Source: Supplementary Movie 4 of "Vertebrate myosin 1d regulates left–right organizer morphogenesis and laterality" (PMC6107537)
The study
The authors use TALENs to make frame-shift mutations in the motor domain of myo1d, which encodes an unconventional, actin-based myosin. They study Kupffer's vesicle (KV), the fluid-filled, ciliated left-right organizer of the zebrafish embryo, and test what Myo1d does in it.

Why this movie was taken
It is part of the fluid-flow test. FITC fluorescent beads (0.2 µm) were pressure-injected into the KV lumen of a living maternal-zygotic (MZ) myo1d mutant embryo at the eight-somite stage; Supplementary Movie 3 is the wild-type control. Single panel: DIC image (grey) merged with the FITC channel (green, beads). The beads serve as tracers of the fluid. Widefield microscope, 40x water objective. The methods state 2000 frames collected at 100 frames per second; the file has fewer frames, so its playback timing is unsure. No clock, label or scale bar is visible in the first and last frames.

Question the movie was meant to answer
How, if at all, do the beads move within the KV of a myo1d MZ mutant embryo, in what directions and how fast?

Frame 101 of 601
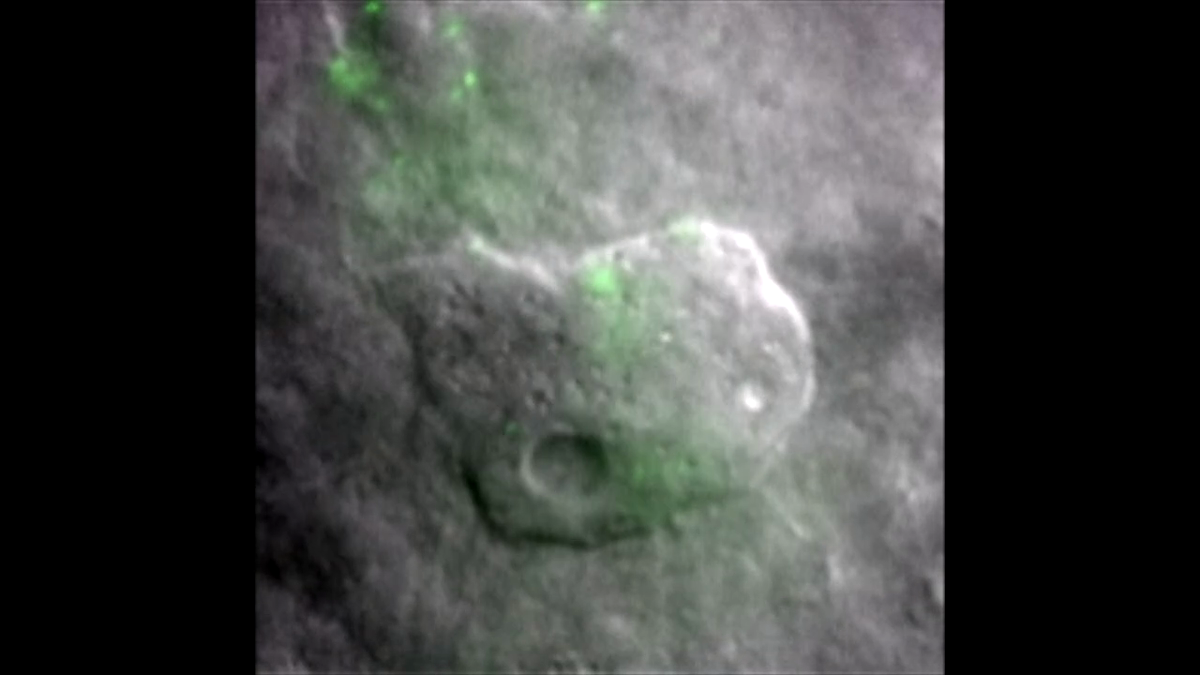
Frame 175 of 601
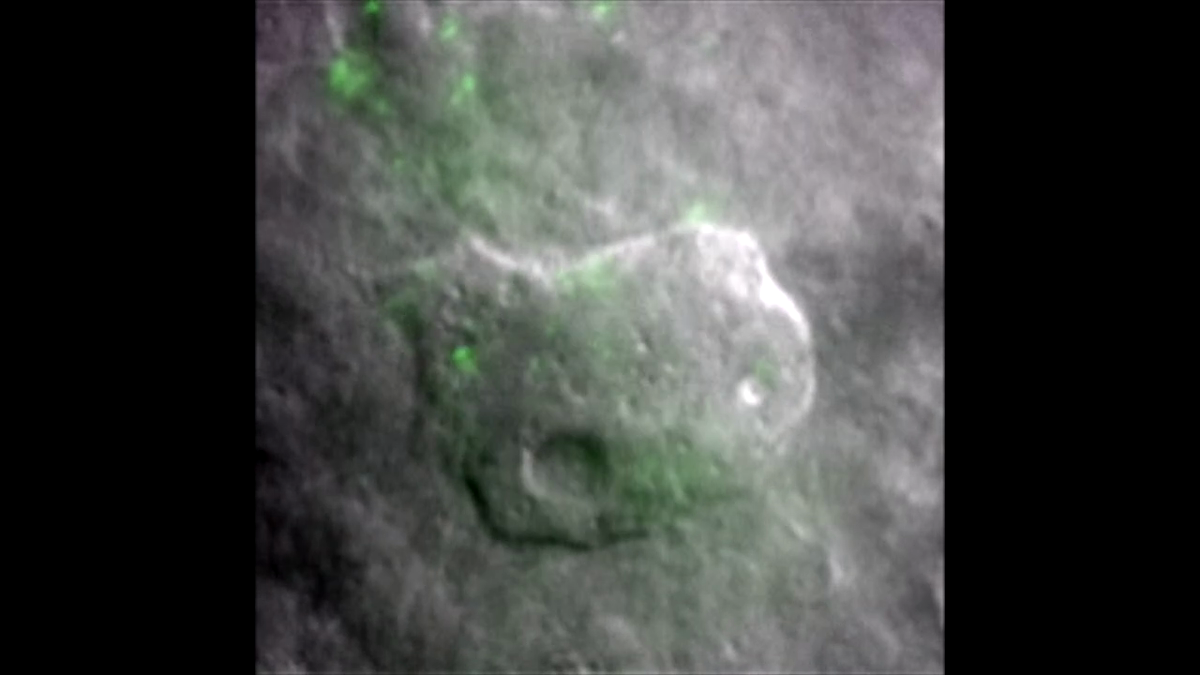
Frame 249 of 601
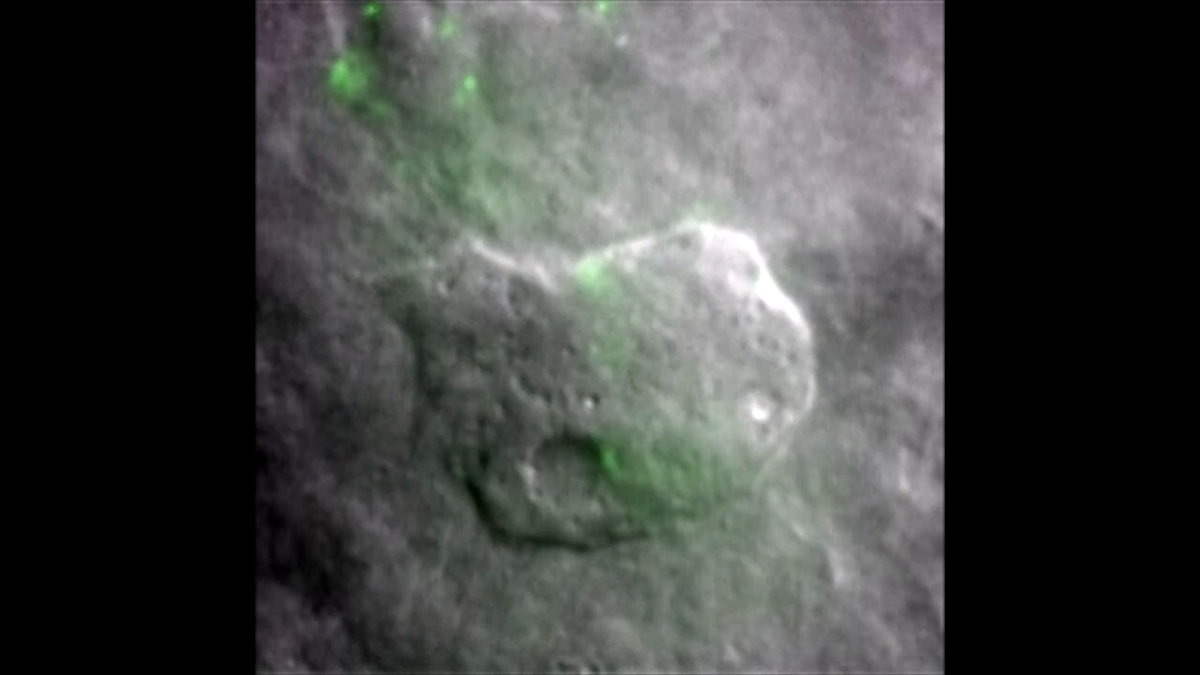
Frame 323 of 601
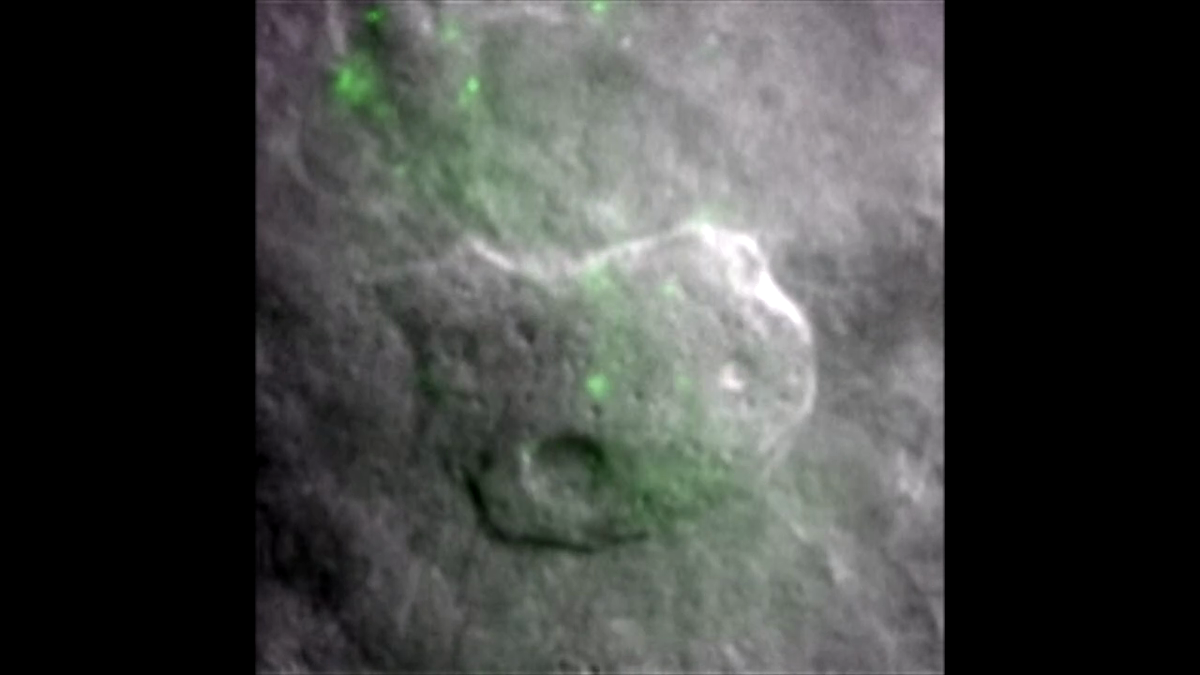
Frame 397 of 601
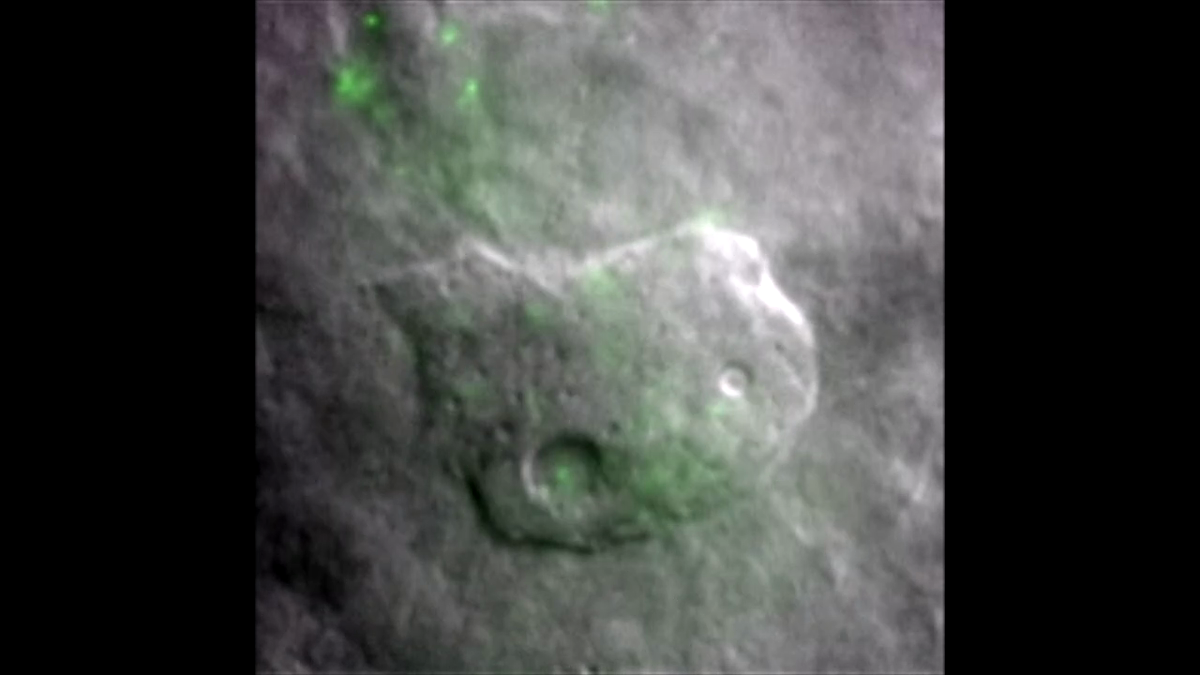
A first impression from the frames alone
The notch repeatedly diverts material out of the main loop into a side lobe. Seen: a bright bead or cluster reaches the notch and turns into the far lobe before frame 80. Another takes the same turn-off around frames 545-579, then slows near the side wall. Other beads climb that side wall toward the notch. Inference: streams that converge in one plane must leave it, so flow there is probably three-dimensional. A protruding wall acting as a flow divider would mean that lumen shape, not only cilia, patterns the signal. A closed counter-eddy was not seen.

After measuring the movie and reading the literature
Side stream turns off beneath a wall notch
In one misshapen zebrafish left-right organ, part of the moving fluid repeatedly turns off beneath an indentation in the wall and runs down a side lobe, although it was not shown to circle back or to be caused by the indentation.

What is missing comes first. There is one mutant flow movie, with no depth, no cilia map and a wild-type control with too few tracers. The cause of what follows is therefore untested.

Kupffer's vesicle normally carries one round current that helps to tell the zebrafish embryo left from right. In this myo1d mutant the vesicle is indented, and the paper reports only that unidirectional flow was lost. The first reader saw material turning off at the indentation into a side lobe.

That is real in this embryo. Two bright bead clusters, about 500 frames apart, rise in the stream, turn left below the notch and descend into the lobe; the second slows near the side wall. A third, fainter bead turns left too. But of seven bright beads that could be followed past the approach, three turned left, three continued upward and one went right. So this is a branch, not the fate of most material.

Unlabelled particles in the DIC image give better evidence. Motion up the stream, left under the notch and down the lobe has the expected direction in six of six time blocks for each of the three arms, although not every block is significant alone. Directions agree between thirds of the movie and vanish when frames are shuffled.

I first thought that the diverted fluid circled back as a closed counter-swirl. The extra tests do not carry that. The return arm had the right direction in only three of six blocks, the ring test failed at a second time lag in two blocks, and four of forty shuffled movies passed it. The average flow also points outward. A swirl may exist, mainly early on.

Flow out of the plane is likely. The first cluster blurs after the turn, and bright beads appear three times beyond the in-focus wall line. The notch is then probably not a full-height barrier, which weakens the flow-divider idea. Misplaced or misoriented cilia could produce the same branch: the sibling study reports altered orientation in this mutant, and this paper reports fewer cilia. An oblique cut through one vortex is not excluded.

The paper plots coiled tracks in the left lobe without describing them, and its authors changed the word 'erratic' when asked to describe it. Figure 1 and the supplements show dysmorphic vesicles but no flow pattern.

I judge it a new case of a known kind, of modest interest: disturbed flow in this mutant is published; the location and persistence of this side stream, in one embryo, are what remains.

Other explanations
(1) Misoriented or sparse cilia, not wall shape. For: cilia orientation is altered and flow disturbed independently of KV size in MZ myo1D fish (PMC5955935); cilia are fewer in mutants (Supplementary Fig. 4c). Against: nothing in this movie. About 60% as main or joint cause.
(2) One tilted three-dimensional vortex cut obliquely (the reader's own refuting case). For: defocus, beads beyond the wall line, outward divergence, 3 of 7 beads continuing upward. Against: DIC particles in one focal plane move left on one side of the notch and right on the other, though DIC has depth too. Not excluded; about 25%.
(3) Injection disturbance. Against: direction persists in 6 of 6 blocks. About 5%. An effect of injection on the wall shape itself is untested.
(4) Tracking, aliasing, drift or display artefact. For: ring test weakly specific, lag test fails in the fast stream. Against: kymograph slopes with shuffle nulls, and two clusters visible by eye. About 3% for the side stream, much higher for the closed swirl.
(5) The two bright passes may be the same clump returning; DIC particles support the route separately.

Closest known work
PMC5955935 (opened, passages) is nearest: Juan et al. 2018, MZ myo1D fish (63 mutants). Same: circular flow geometry lost, bead trajectories, called erratic/chaotic. Differs: attributed to cilia orientation and measured around one KV centre; passages read describe no side stream at a wall notch. Its figures could not be viewed, so such a pattern may be visible there.
PMC6107537 (source): same embryo, coils plotted but not described, shape proposed as a cause.
PMC4980428 (opened, passages), model of three-dimensional KV flow. Same: opposing whirlpools from dorsal and ventral cilia, motion out of the midplane. Differs: near-spherical lumen.
PMC8047213 (opened, passages), Pkd2: KV architecture and altered flow maps; no side stream in passages read.
Left as new: the location and persistence of one side stream in one embryo.

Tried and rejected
My earlier claim of a persistent closed counter-swirl was withdrawn: return arm right in 3 of 6 blocks, lag-2 failure in blocks 4 and 5, and 4 of 40 shuffles passing the four-arm ring test. First particle tracker found almost nothing. Wild-type flow map too sparse: 62-64% of vectors clockwise, mixed with noise. A split ratio from brightness correlation (0.62 left against 0.18 right) rests on two events and was replaced by bead fates. Right arm block 1 (p 0.45), top arm block 5 (p 0.19), and left arm blocks 3 and 4 (p 0.07 and 0.14) are not significant alone. A clockwise corner swirl near (200,288) appears in one averaged map and was not tested further.

